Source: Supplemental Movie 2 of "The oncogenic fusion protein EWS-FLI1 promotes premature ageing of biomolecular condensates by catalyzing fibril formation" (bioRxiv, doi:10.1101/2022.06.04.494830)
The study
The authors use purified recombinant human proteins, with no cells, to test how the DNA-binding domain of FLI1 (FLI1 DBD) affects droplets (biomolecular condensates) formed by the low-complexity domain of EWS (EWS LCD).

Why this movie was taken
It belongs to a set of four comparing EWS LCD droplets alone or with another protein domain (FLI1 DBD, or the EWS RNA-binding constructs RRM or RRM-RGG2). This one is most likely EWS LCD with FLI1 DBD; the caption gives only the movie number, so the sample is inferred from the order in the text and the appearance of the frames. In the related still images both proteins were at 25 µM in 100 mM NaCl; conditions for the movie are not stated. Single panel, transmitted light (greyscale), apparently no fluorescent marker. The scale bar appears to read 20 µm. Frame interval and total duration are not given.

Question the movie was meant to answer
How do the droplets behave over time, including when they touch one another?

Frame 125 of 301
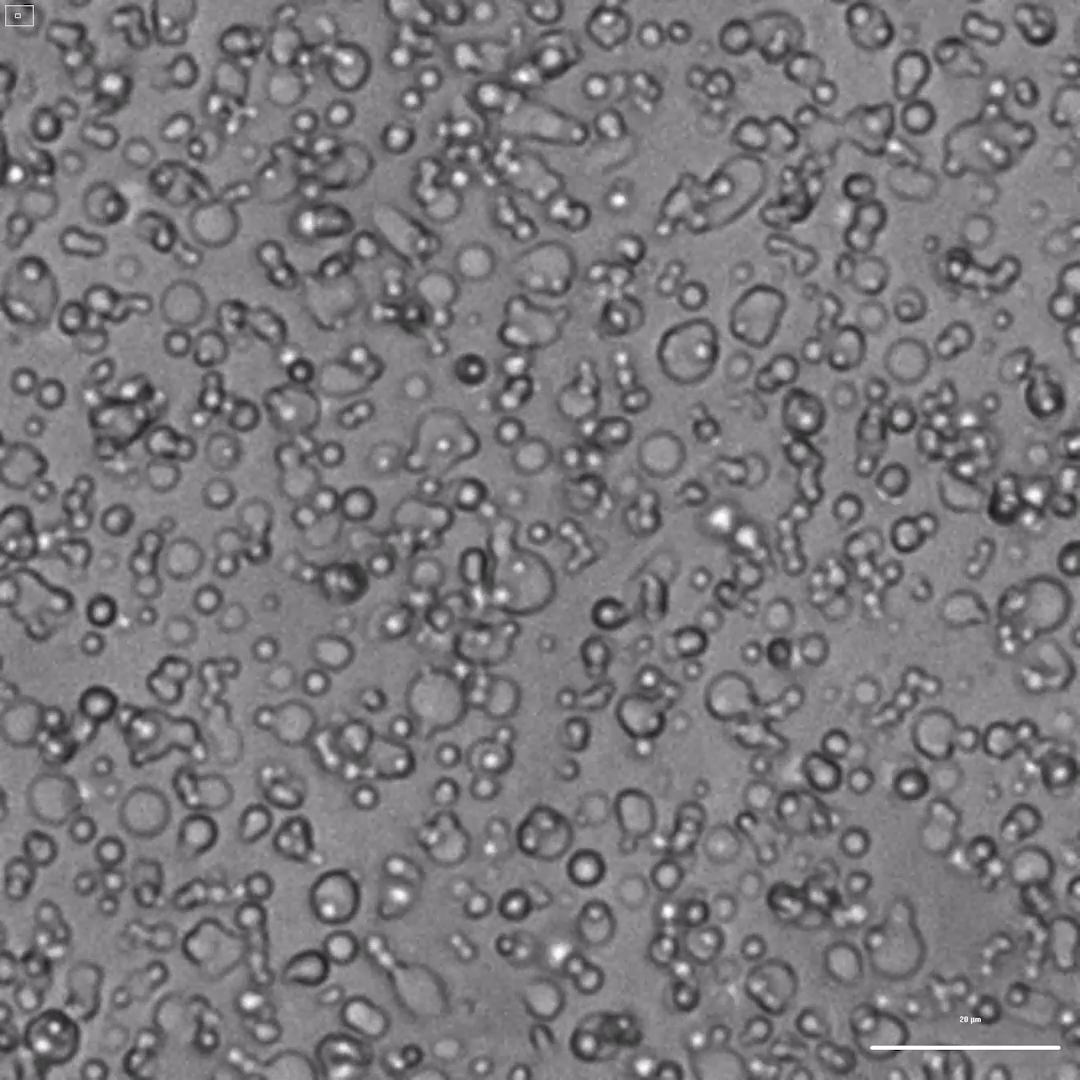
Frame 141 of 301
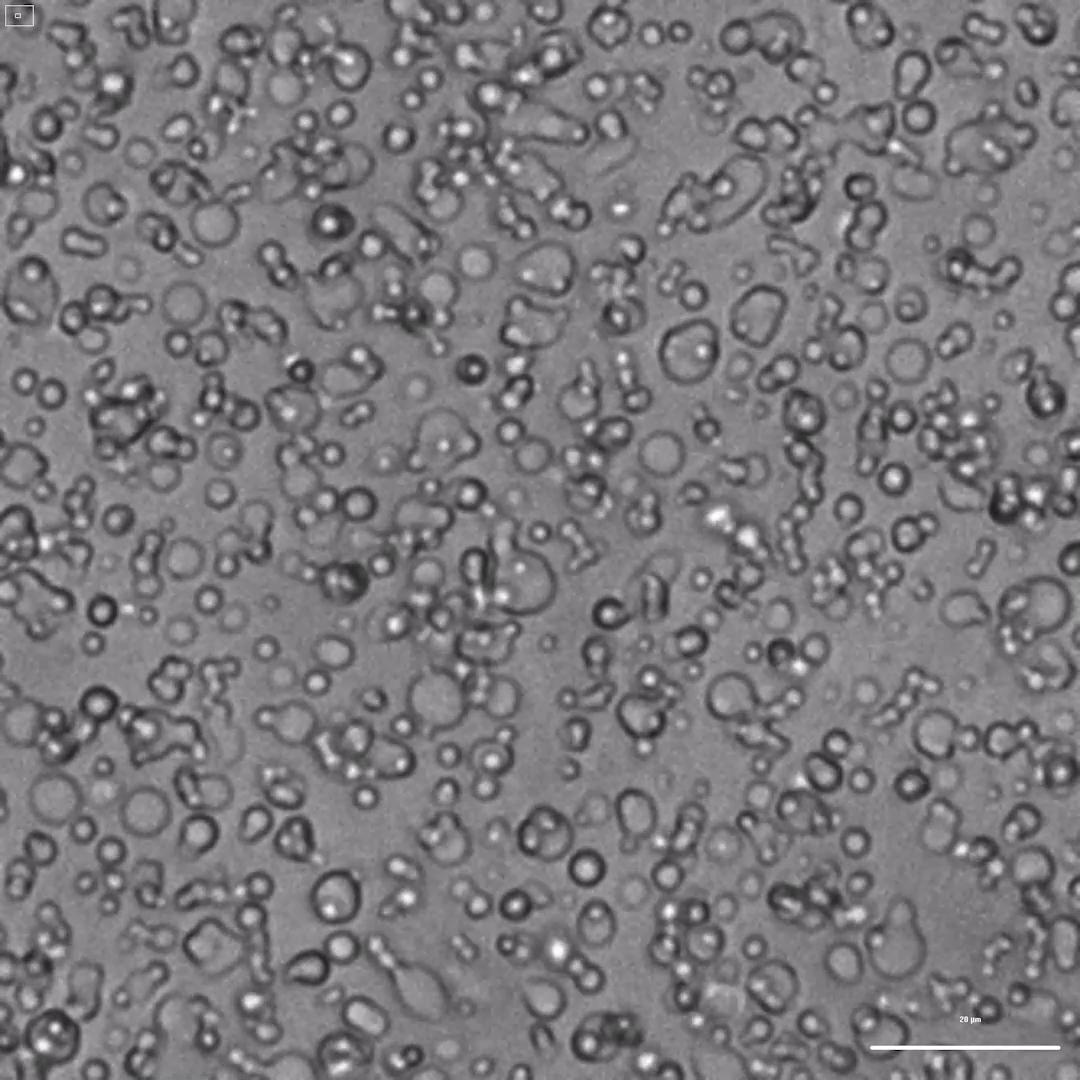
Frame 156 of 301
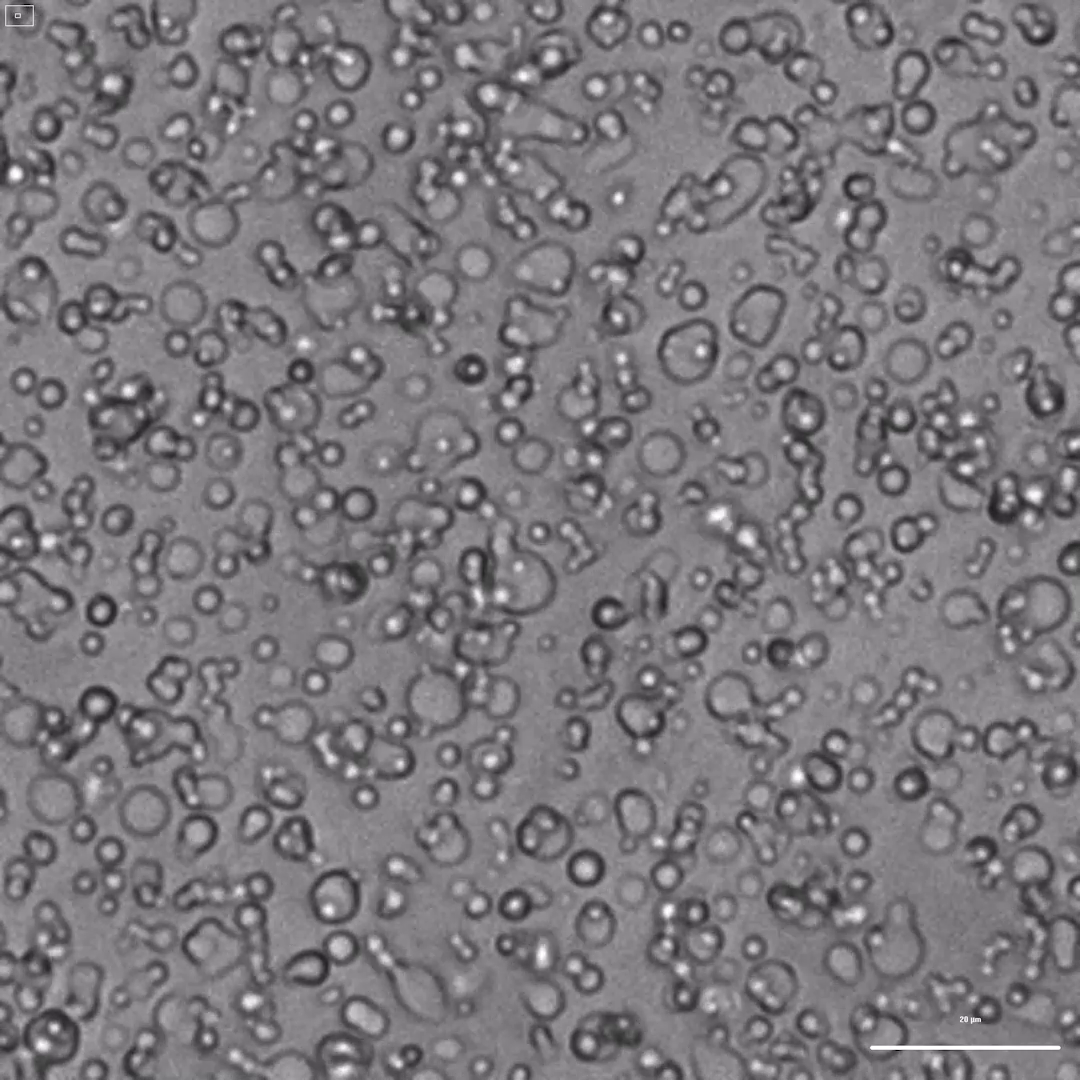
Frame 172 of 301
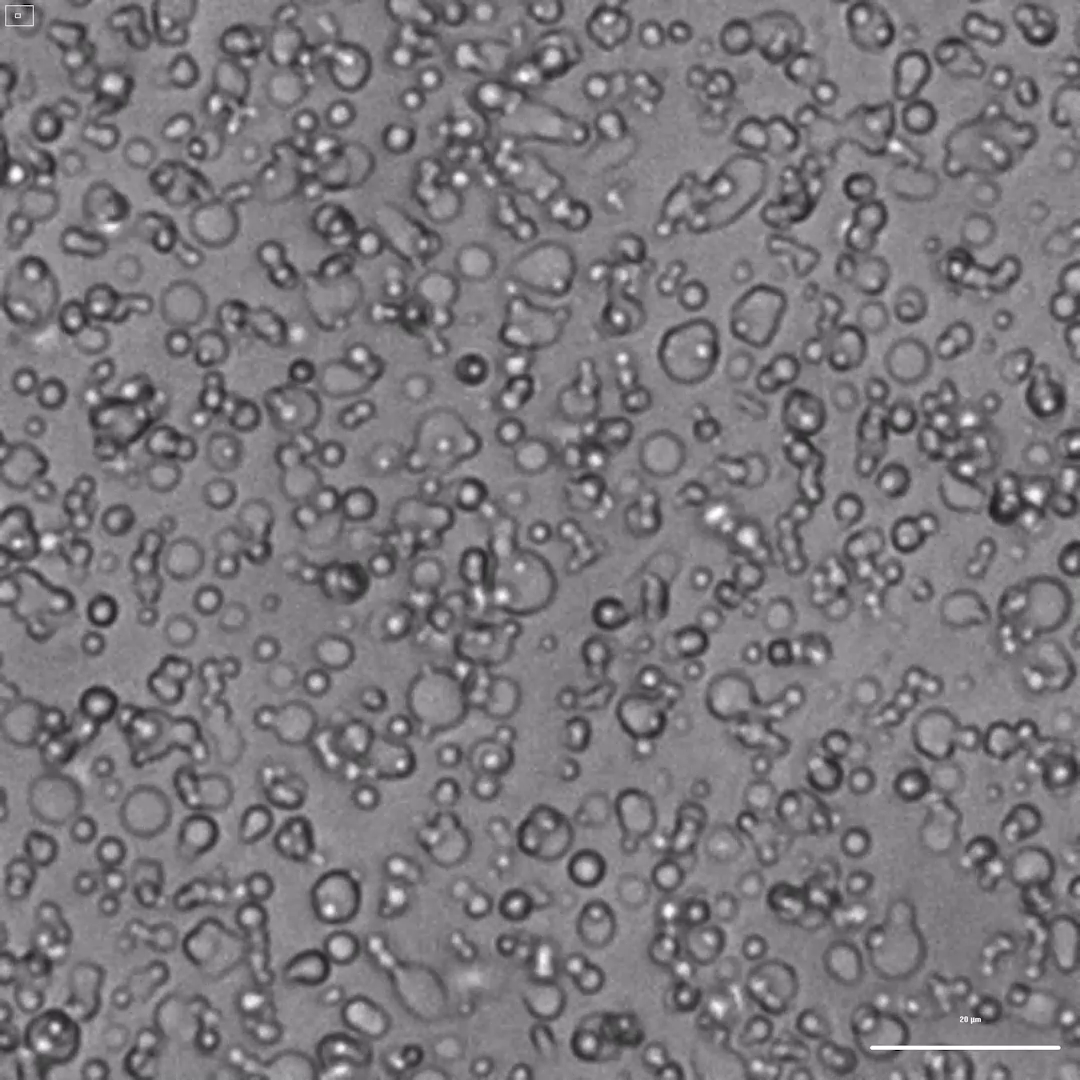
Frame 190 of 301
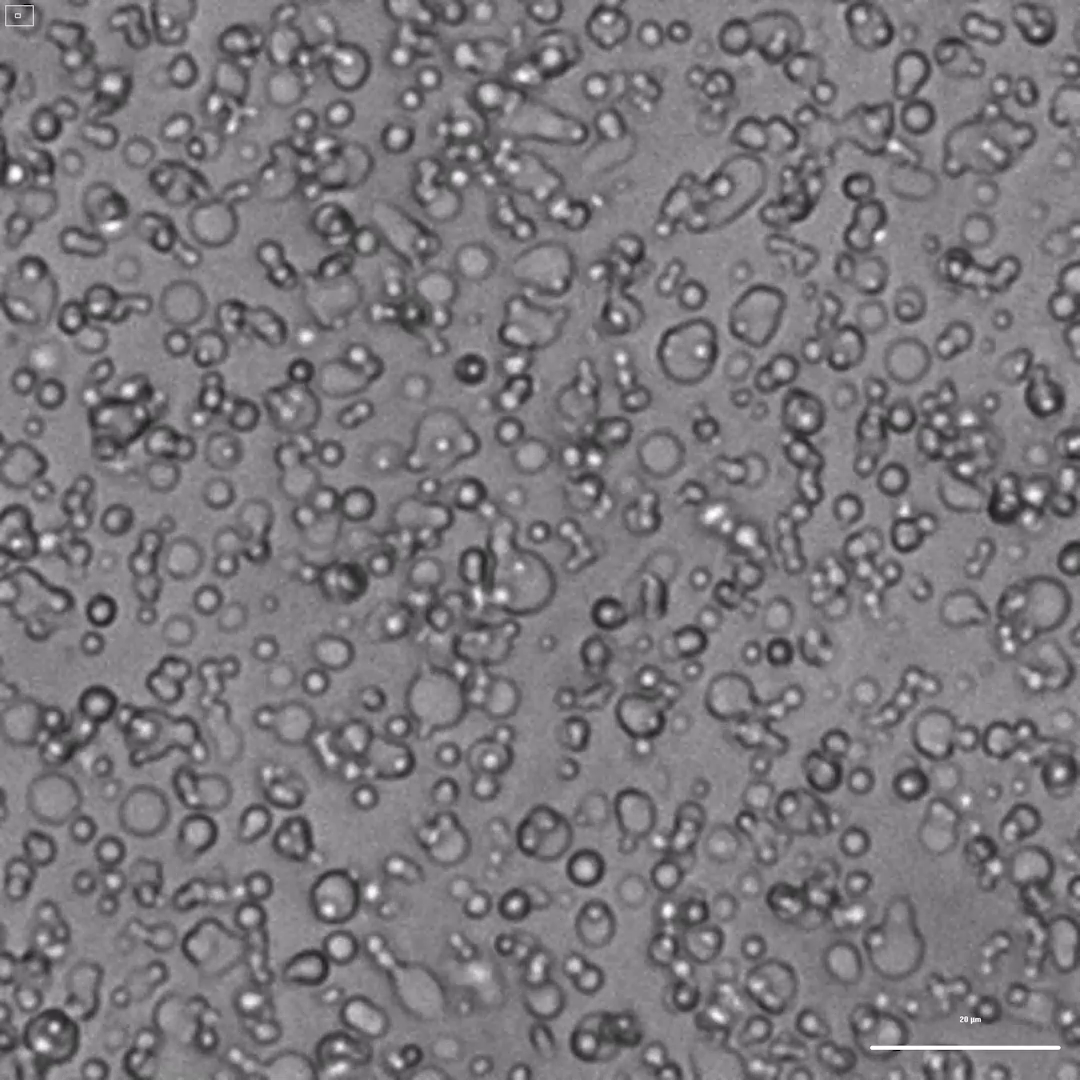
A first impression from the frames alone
A settled condensate changes shape and angle when a droplet docks, then freezes again. Seen: the oval keeps its leaning outline for over 100 frames. It becomes an upright, parallel-sided, streaked rod between about frames 114 and 121, and looks the same to frame 301. Inference: a host firmly pinned to glass, or fully solid, should not straighten when a smaller droplet joins it. The protein may flow briefly at a new contact and then arrest, as a yield-stress or ageing gel would. The docked droplet lying along or on top of an unchanged oval is the main alternative.

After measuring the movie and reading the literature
Docked droplet lengthens a stuck condensate
In one of five dockings examined, a small protein droplet landed on the end of a stuck oval condensate and became a smooth extension of it within a few frames, without turning it or moving its older half; whether the two truly merged cannot be settled from these images.

In this movie, most likely EWS LCD with the FLI1 DNA-binding domain, the test that matters most cannot be run: bright-field frames cannot show whether protein mixed. A substitute test came out inconclusive. I measured how much of a host's old dark rim survives where a droplet lands. It kept 0.87 in the flagged event, but apparent stackings also lose rim darkness (0.70 and 0.57), so rim loss does not prove merging.

The event itself is real. A small oval condensate sits still for over 100 frames. A bright, out-of-focus droplet hovers at its lower right end from about frame 96, dims at frames 115-117, and from about frame 118 the pair looks like one upright rod. Most of the change takes 3-7 frames, and the outline then stays put. A comparison of two earlier windows of the same oval finds no change.

The older condensate did not straighten or turn. Its side walls stay within about a pixel and its upper half keeps a correlation of 0.98-0.99 with its earlier image. Only the lower end changed: the cap faded on the axis, the walls ran on for another 8-10 pixels, about 1 µm, and a faint waist stayed. The argument that a pinned or solid host should not straighten therefore has nothing to explain.

I favour partial coalescence that stopped early, at about 50%, over a droplet adhering to or lying on an unchanged host, at about 40%. Continuous walls with no visible inner arc favour joining; the waist and the rim test hold it back. Of five dockings viewed, only this one gave a smooth extension; one was ambiguous and three looked stacked or separate.

If they joined, why they stopped is untested. FLI1 DBD slows recovery after bleaching in the paper's Fig. 3f, which favours a gel. But in Movie 1, presumably EWS LCD alone, a fused pair stayed oval from frame 223 to the end, so pinning to the plate may hold a non-round shape. All three fusions viewed in Movies 1 and 3 smoothed within 1-2 frames, though frame intervals are unknown.

The paper says these condensates 'no longer coalesce', and its stills show irregular, multi-lobed shapes. It does not plot such an event in the parts I read. Partly fused, non-round shapes are already predicted by simulation. This is at most one small example of a known kind. Two-colour droplets in z-stacks, on coated and uncoated glass, would settle mixing and pinning.

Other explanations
1. The droplet adheres to or overlies an unchanged host (about 40%). FOR: upper half unchanged, faint waist, three nearby dockings that look stacked, and rim fading in apparent stackings too. AGAINST: continuous walls and no visible inner arc, unlike those three.
2. Whole host yields, turns and freezes, the first reader's strong form (about 4%). AGAINST: rims within 1 px, upper-half correlation 0.98-0.99.
3. Purely optical change: drift, focus jump, splice or compression (about 6%). AGAINST: neighbouring teardrop correlation 0.97-0.995, no splice at the event, no change in the sham windows.
Cause of arrest, inside the best explanation: gel or pinning. For a difference from ordinary liquid fusion: 3 of 3 fusions viewed in Movies 1 and 3 smoothed in 1-2 frames against 3-7 here. Frame intervals are not stated and droplet sizes differ, so this is weak.

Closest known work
Nearest: PMC8924231 (opened), simulations in which condensates that strengthen faster than they fuse are trapped in 'non-spherical or partially-fused states', and fusion of small clusters to matured condensates gives aspherical shapes. Same: small body joining an aged one, incomplete rounding. Differs: simulation, no EWS or FLI1, no surface. Left as new: at most one watched example in this system.
PMC11788481 (opened): sticker-spacer simulations of arrested fusion; no such event in the passages read.
PMC10634919 (opened): EWS LCD droplets fuse into larger ones; no FLI1 DBD-treated droplets in the passages read.
Abstract only: PMC8514506 (viscoelastic fusion dynamics), PMC11736840 (arrested coalescence in emulsions).

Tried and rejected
Retained-rim test: run to separate merging from stacking; it did not separate them (flagged 0.87; others 0.57, 0.70, 0.92, 0.59), so the earlier argument that rim loss marks merging was withdrawn and the probability lowered.
Second merge at x 784, y 189: seen frame by frame it keeps a faint lobe, so downgraded to ambiguous.
Thresholded outline, area and angle: the mask leaked into a faint neighbour and was unstable (520 to 994 px with no visible change); rim positions by row were used instead.
Late relaxation of the streak: not claimed, as unchanged features fade too.
Whole-movie change maps: mostly moving out-of-focus droplets, not turned into a fusion count. The control scan stopped after Movie 1 for lack of memory; Movies 3 and 4 were checked by selected crops.

